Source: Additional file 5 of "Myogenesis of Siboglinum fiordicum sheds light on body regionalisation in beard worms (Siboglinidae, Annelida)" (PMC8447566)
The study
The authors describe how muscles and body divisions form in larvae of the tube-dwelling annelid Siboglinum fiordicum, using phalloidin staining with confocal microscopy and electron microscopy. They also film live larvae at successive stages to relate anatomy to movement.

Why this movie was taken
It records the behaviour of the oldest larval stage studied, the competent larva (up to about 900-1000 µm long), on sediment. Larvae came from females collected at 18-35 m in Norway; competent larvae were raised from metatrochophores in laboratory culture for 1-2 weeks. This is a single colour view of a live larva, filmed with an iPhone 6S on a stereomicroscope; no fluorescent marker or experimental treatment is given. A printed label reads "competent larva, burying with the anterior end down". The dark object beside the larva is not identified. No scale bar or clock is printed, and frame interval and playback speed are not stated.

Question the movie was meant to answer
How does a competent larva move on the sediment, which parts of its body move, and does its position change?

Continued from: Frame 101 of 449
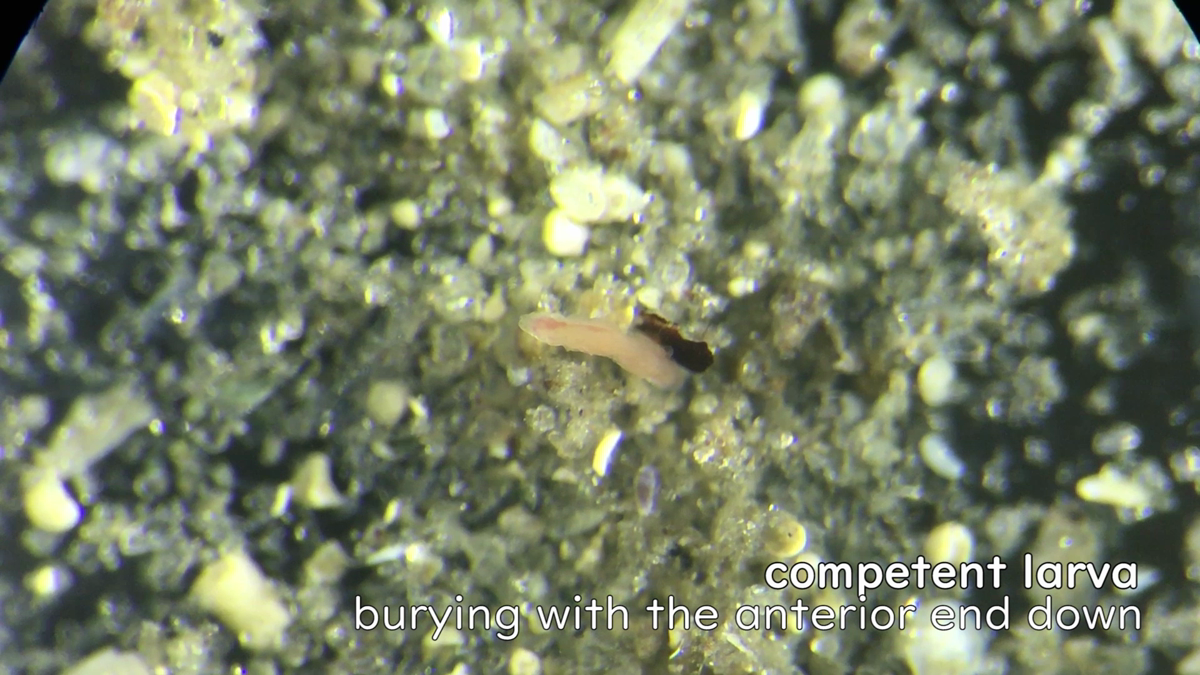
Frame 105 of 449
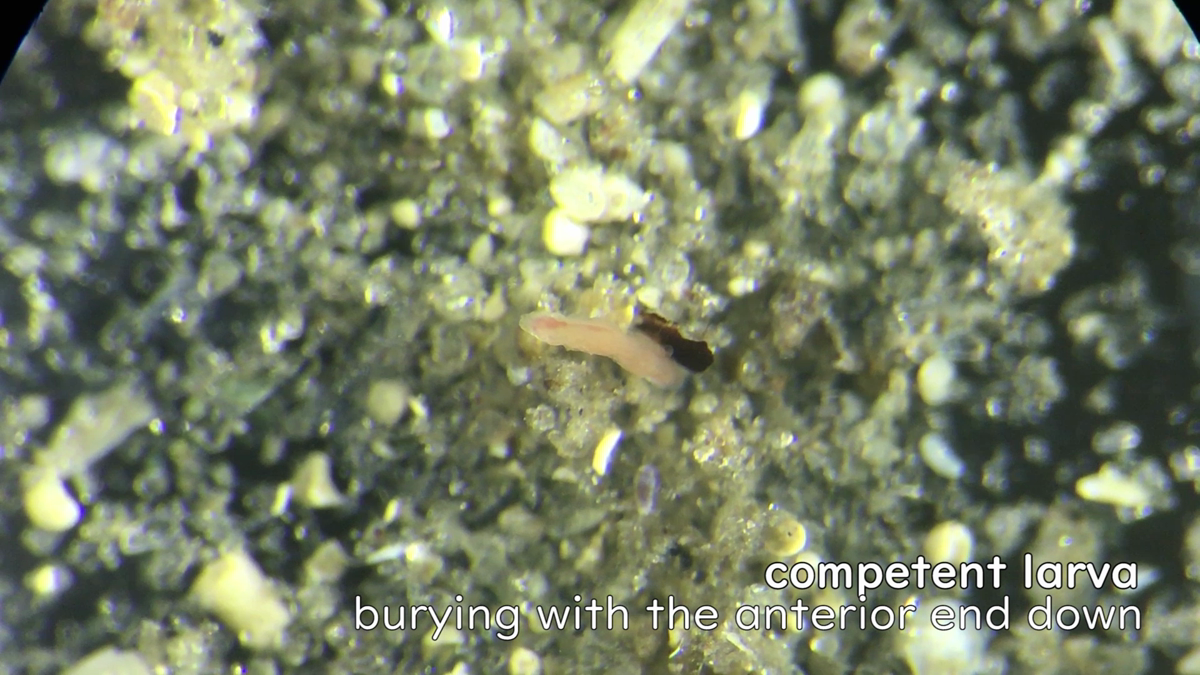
The larva goes on drawing in its clear tip very slowly: over this longer four-frame step the tip retreats by about 0.3% of body length, bringing the total since the start to just under 1%. The red patch behind it shifts the same way, while the blurred far end, the dark object and the grains stay put. Longitudinal muscle near the tip is therefore probably shortening gently, and the rest of the trunk keeps its bend and width, so no wave of contraction has passed along the body and burial has not advanced.

The scalloped flank differs slightly in crispness without shifting along the body, and the reddish streak shows no pulse. Even the loose grains away from the larva hold their arrangement, so no grain-moving current is evident.

The longer interval makes a brisk bending stroke here less likely, while weak ciliary beating remains possible. Which end leads is still undecided.

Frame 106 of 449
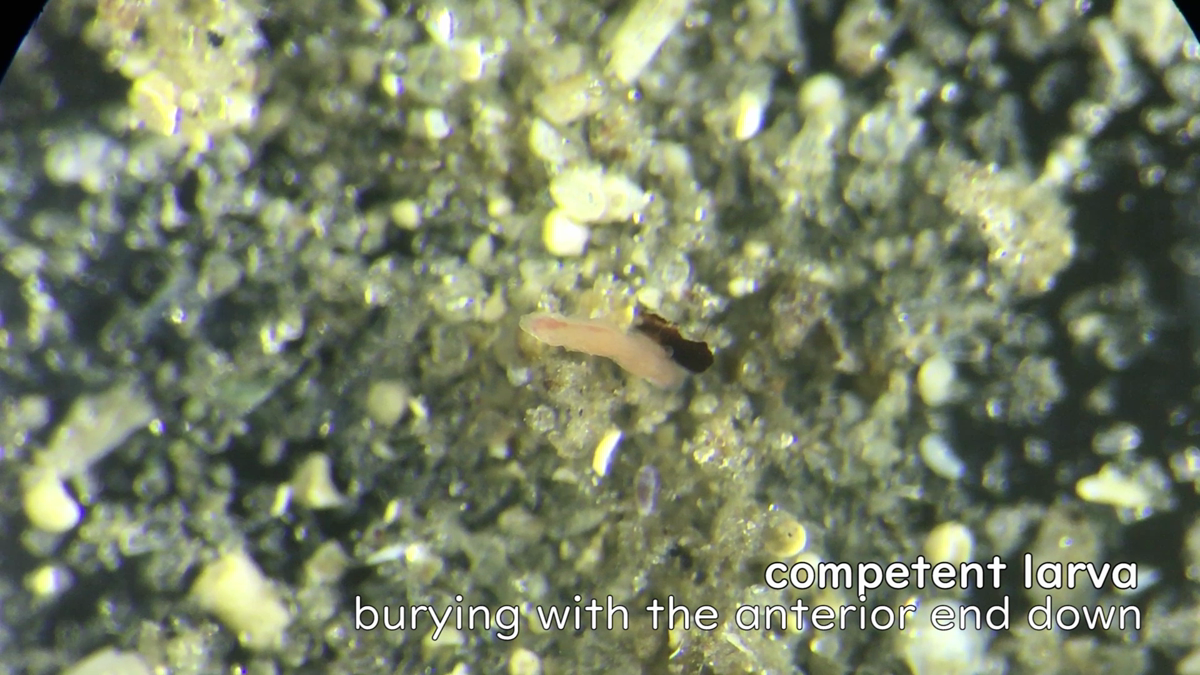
The larva makes no visible stroke in this single-frame step. Its gentle bend and its blurred far end beside the dark object keep their places among the same grains, and burial has not advanced. The slow retreat of the clear tip carries on below what one step can show. The scalloped flank is marginally crisper, but its bumps have not moved along the body, and the reddish streak shows no pulse.

Grains in the open sediment away from the larva also hold their arrangement, so it is driving no current strong enough to shift them. So short a step adds little: a gentle, local shortening near the tip is the only activity detected so far, weak ciliary beating could go unseen, and the leading end is still undecided.

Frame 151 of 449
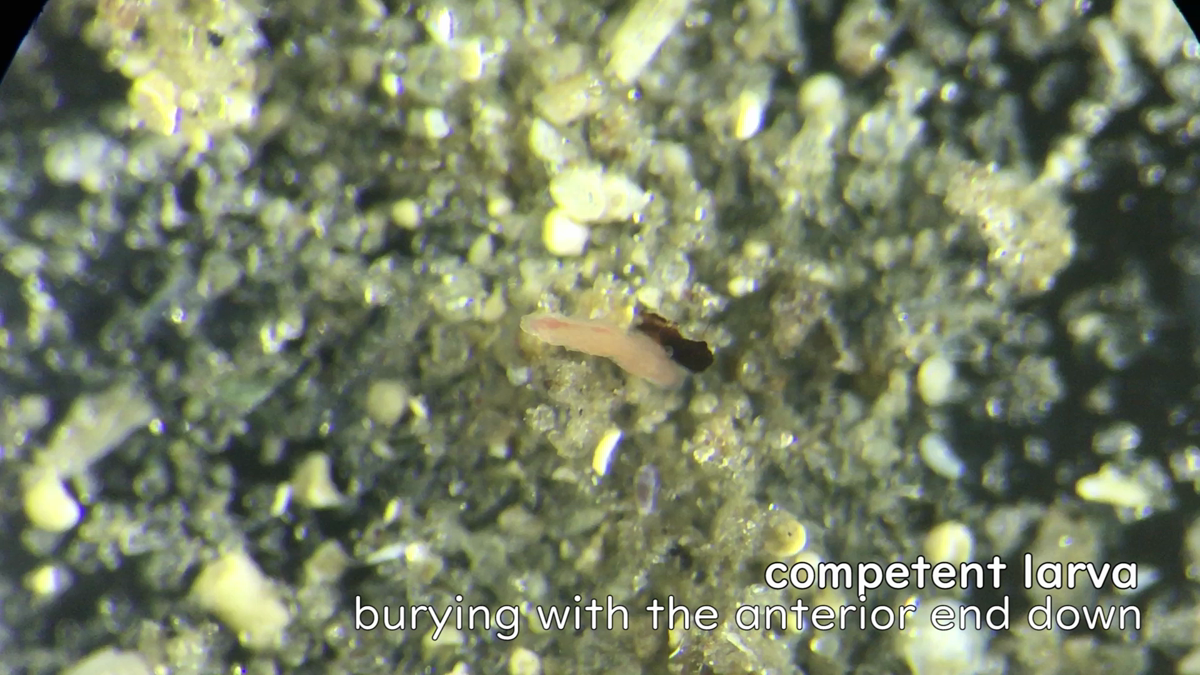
The larva first goes on drawing in its reddish end, then begins to let it out again. The clear tip retreats by roughly another 1% of body length over about the first three quarters of the interval, becoming blunter, and then turns and starts to creep outward. The far end and the grains stay put throughout. A slow longitudinal contraction near the tip, followed by its release or by circular squeezing, would produce this reversal.

The main notch in the flank behind the tip keeps its form and its distance from the tip. That persistence suggests a standing feature such as a groove between body regions, not a wrinkle that comes and goes with muscle tension.

The reddish streak, nearly continuous before, now shows as a patch near the tip and a separate, shorter segment farther back. Blood squeezed along a vessel would fit, but so would a slight roll that hides part of the vessel, and no repeating pulse can be read. Burial has not visibly advanced, and the leading end is still undecided.

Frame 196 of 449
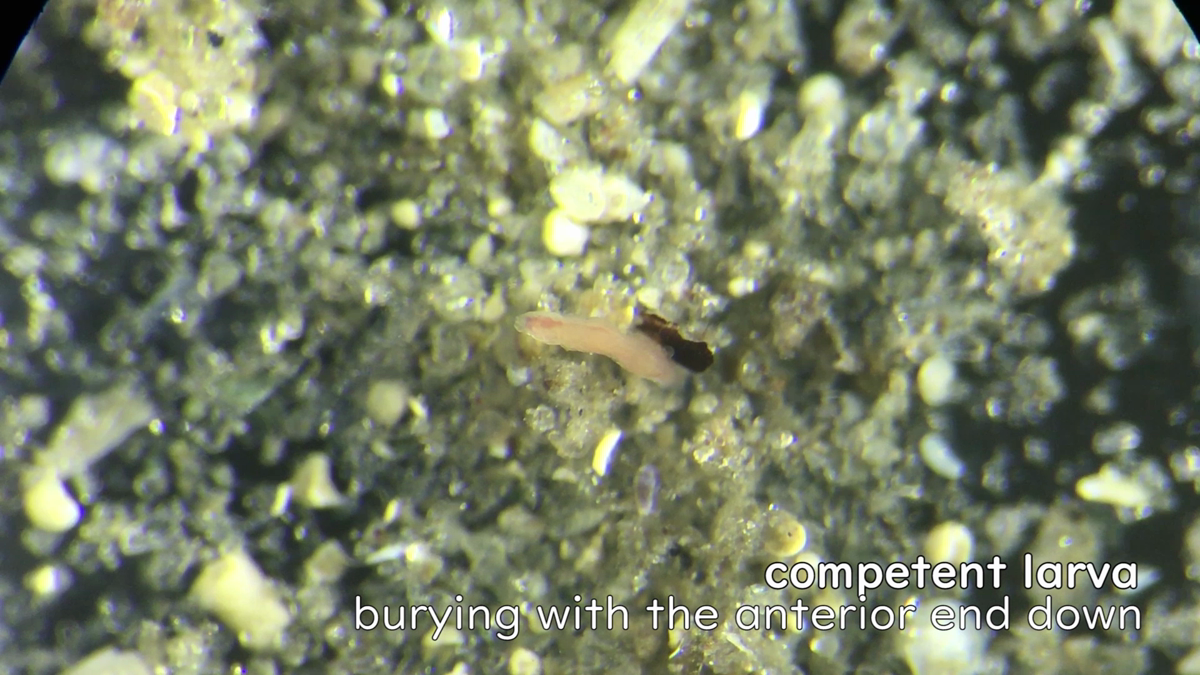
The larva lengthens, pushing its reddish end out while its far end stays where it was. The clear tip advances by roughly 3% of body length, with most of the gain in the first half of the interval and a slower creep after that. The far end holds beside the dark object or edges very slightly the other way, so the two ends part. This is elongation and not travel of the whole larva. The midbody slims by a few percent, as expected if circular muscle squeezes a nearly constant volume while longitudinal muscle relaxes.

The tip itself swells into a rounded clear lobe, reversing its earlier drawn-in shape, which suggests fluid pushed into it from behind. The reddish patch moves with it and the rear streak is fainter, consistent with shifting blood or a slight roll.

Because the body does not translate, this movement does not favour either end as the head. The tip lies on the surface, so burial has not visibly started.

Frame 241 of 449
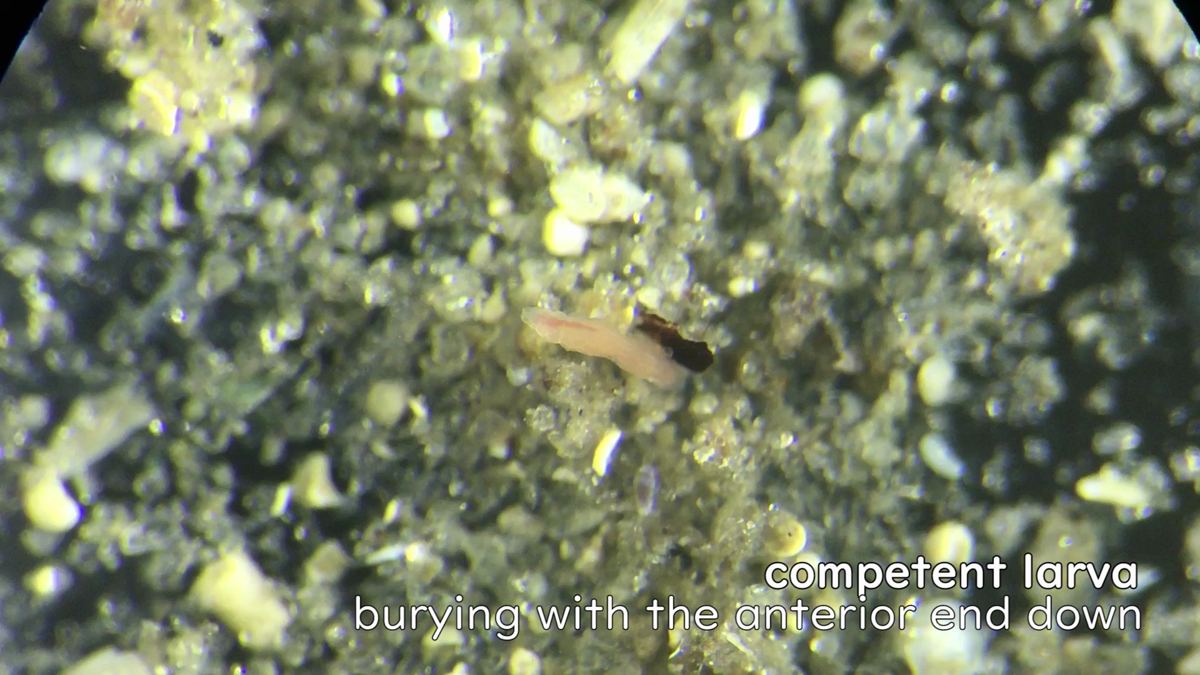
The larva ends its elongation and starts to pull its reddish end back. The tip is held out, even gaining slightly, for about the first half of the interval. It then swings toward the side where the dark object lies and, mostly in the last ten or so frames, draws back by roughly 4% of body length, cancelling about all of the earlier advance while the grains stay put. The bend behind the tip straightens, and the notch in the flank deepens into a furrow that partly crosses the body, which suits longitudinal muscle shortening this region around a groove between body regions. The far end shows no matching backward slide, so this is a contraction of the free end and not a retreat of the whole larva.

The reddish patch lengthens gradually into one continuous streak, mostly before the withdrawal. Blood refilling a vessel or a slow roll of the body could each explain it; one such change is not a heartbeat.

Pulling toward the far end fits a head already lower there, but a simple back-and-forth movement would look the same. No deeper burial is clear.

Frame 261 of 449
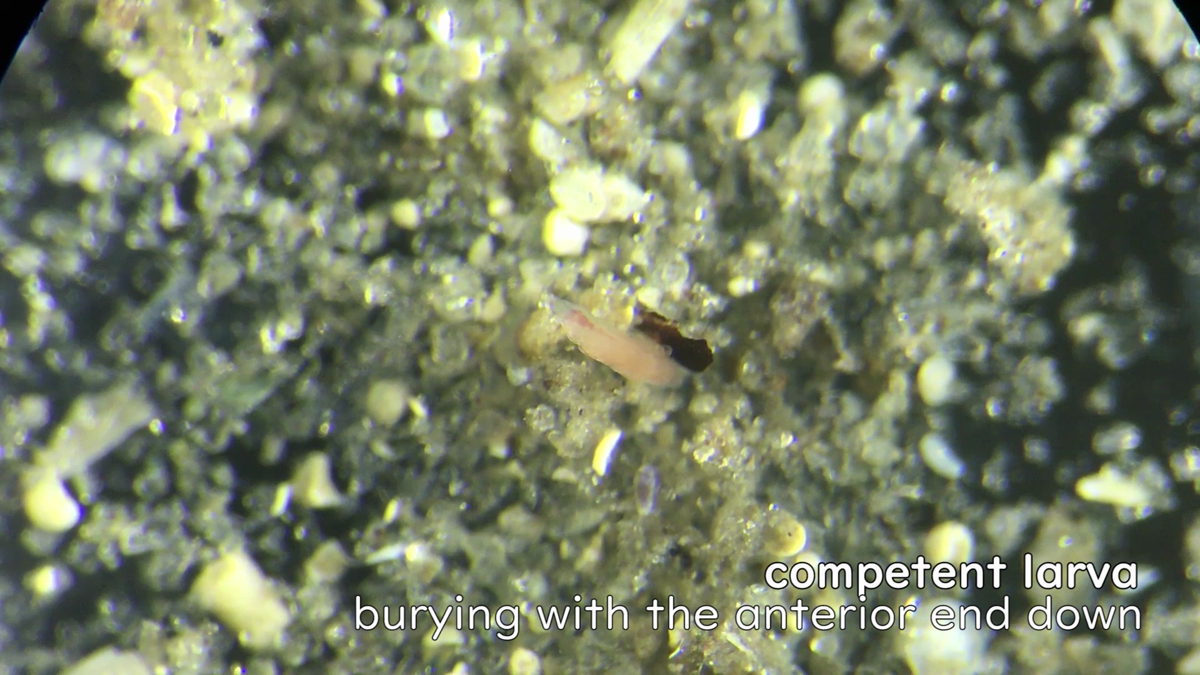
The larva contracts strongly, hauling in its reddish end and swinging it toward the side where the dark object lies. The swing comes mostly in the first half of the interval, followed by a steadier pull inward, leaving bare the sediment lump the end had covered. Visible body length drops by about 15% while the midbody widens by about a tenth. This is what longitudinal muscle does when it shortens a body of nearly constant volume, pulling harder on the side toward the swing; some tilt could add to the foreshortening.

The far end is not a perfectly fixed anchor. In the second half of the interval its pale rim begins to draw in, by roughly 2% of body length, so the contraction reaches both ends, although the free end moves far more. Whether chaetae provide any grip cannot be seen.

The clear tip narrows, and the long reddish streak contracts to a compact patch with a faint tail. Compression may be displacing blood, though a roll remains possible.

The withdrawal now far exceeds the earlier advance. A partly hidden head with the trunk drawn toward it remains a fair reading, but deeper penetration is not visible.

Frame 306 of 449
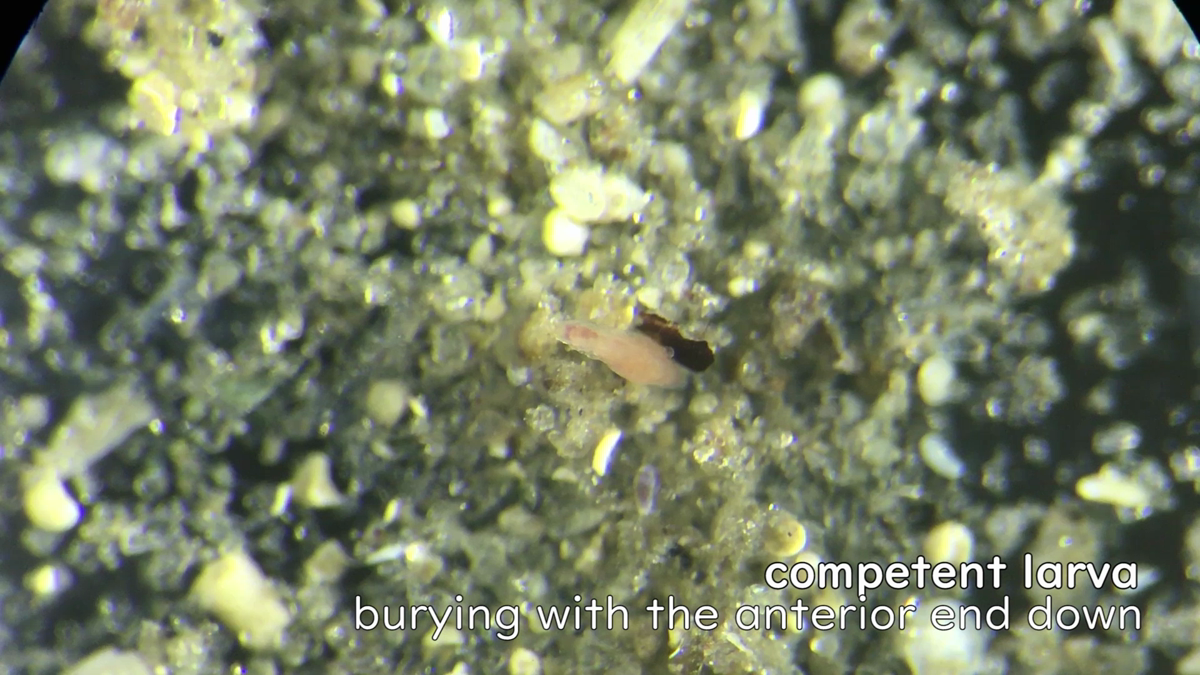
The larva completes its contraction and then starts to lengthen again, beginning at the far end. In the first half of the interval both ends draw in: the reddish end becomes short and blunt with the red patch almost at its tip, and the pale rim of the far end retreats a little more. Visible length reaches a minimum roughly 12% below its starting value, with the midbody at its stoutest. Then the far end pushes out beside the dark object by 3-4% of body length, slightly past its position before the contraction, and only after this starts does the region behind the reddish tip slim and reach back out, recovering about half of the loss.

That order is informative. With the trunk still stout, renewed elongation of the far end looks like a small thrust, as circular muscle there would give by squeezing fluid forward. In soft-bodied burrowers generally, a widened region can hold the body while the front is pushed ahead (PMC9923007). If the far end is the head, this is the most burrowing-like movement so far, but re-expansion after contraction, or a tilt, would look similar.

The reddish end also swings away from the dark object's side, and the flank inside this bend crumples into several coarse scallops, probably wrinkles over shortened longitudinal muscle. The red patch splits into segments, consistent with displaced blood or a roll. Lasting deeper entry cannot be confirmed.

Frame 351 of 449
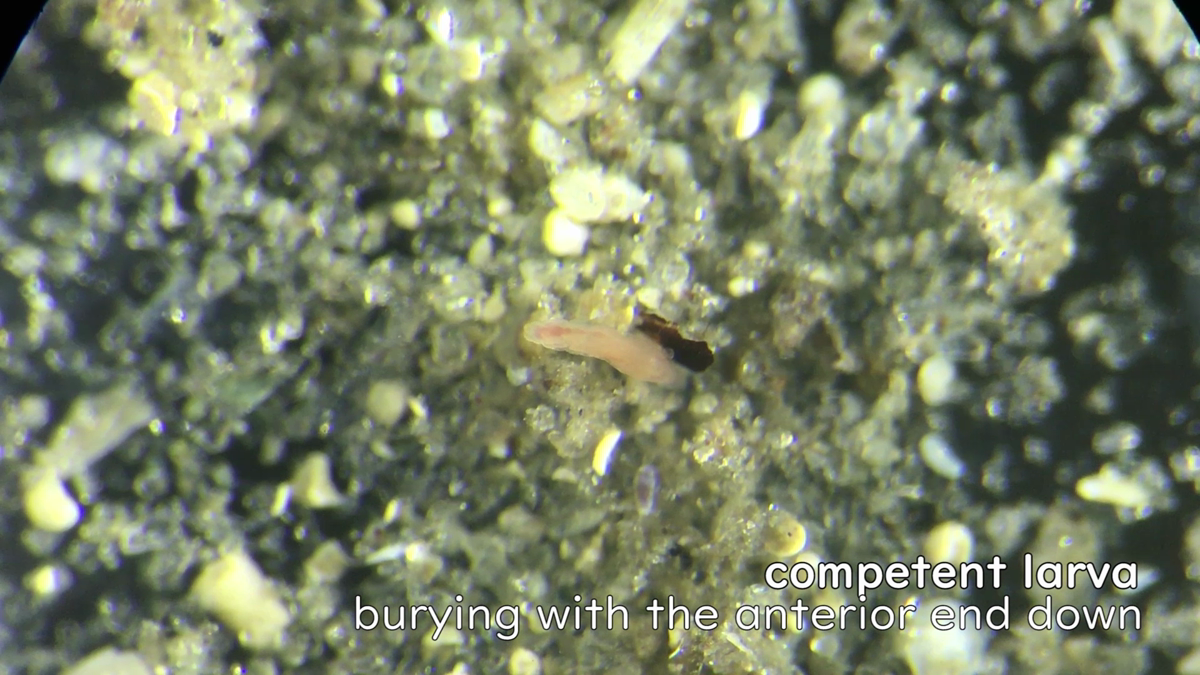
The larva now stretches its reddish end back out, undoing much of the earlier shortening. The tip advances steadily across the sediment lump it had uncovered, while the far end, already extended, keeps its place beside the dark object or settles back very slightly. Visible length rises by about 20% and the stout midbody slims, which is what a hydrostatic skeleton does when circular muscle squeezes a nearly constant volume and longitudinal muscle relaxes. Tilting back toward horizontal could add some of the length, but would not by itself slim the body.

The coarse scallops flatten into a finer edge, supporting the reading that they were wrinkles over shortened muscle. The compact red patch draws out into a longer streak, as a vessel stretched or refilled with blood would.

Elongation has therefore passed from the far end to the free end. If the far end is the head, its small thrust was not followed by a lasting haul-in of the trunk, because the trunk has simply lengthened back onto the surface. This stroke may be resetting the next pull, but deeper entry is not visible.

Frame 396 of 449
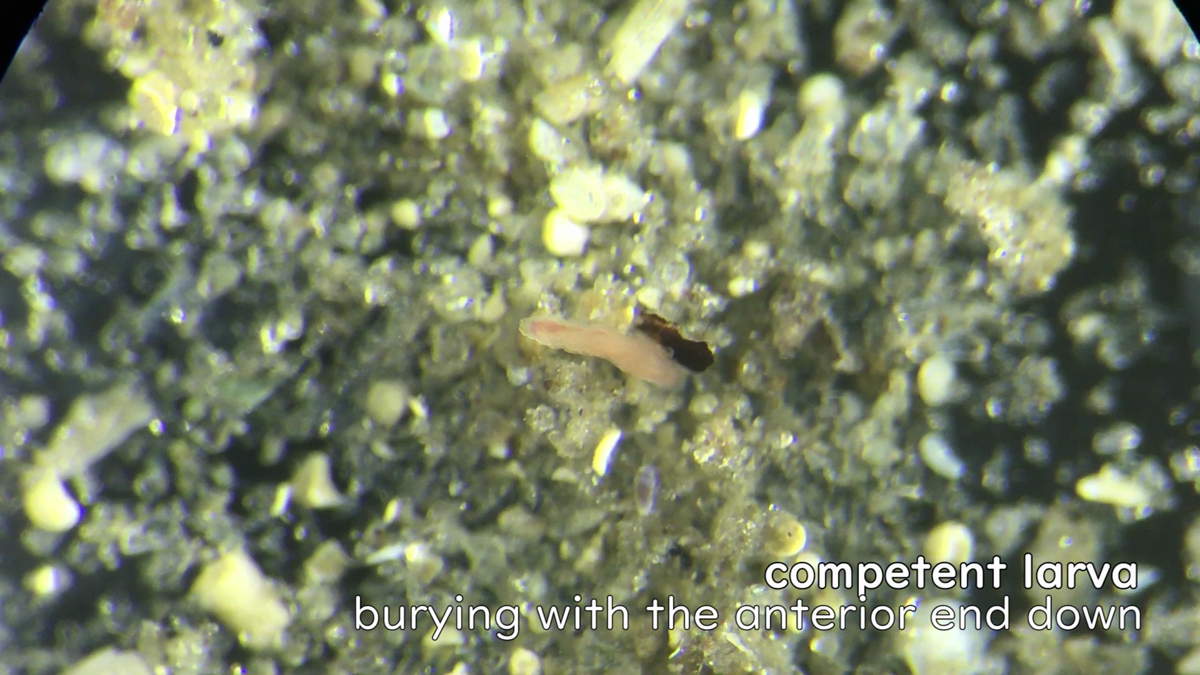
The larva's extension slows and almost stops. Its reddish end gains only about another 3% of body length, mostly early in the interval, and then nearly holds still while the far end keeps its place beside the dark object. The clear tip draws out from a rounded lobe to a narrower point, and the region behind it straightens. This suits circular muscle pressing the last fluid toward the tip as longitudinal muscle finishes relaxing, though passive recoil of the body wall could contribute.

The flank near the tip keeps small, fine notches, with no return of the coarse wrinkles seen during shortening. The red patch now runs back into a longer, more continuous streak, as expected if blood spreads along a lengthening vessel, but a slight roll could also expose more of it.

If the previous stroke was resetting a pull, that pull has not begun. The far end holds still during this interval, neither drawing in nor pushing farther out, so the larva has changed shape without clear burial progress.

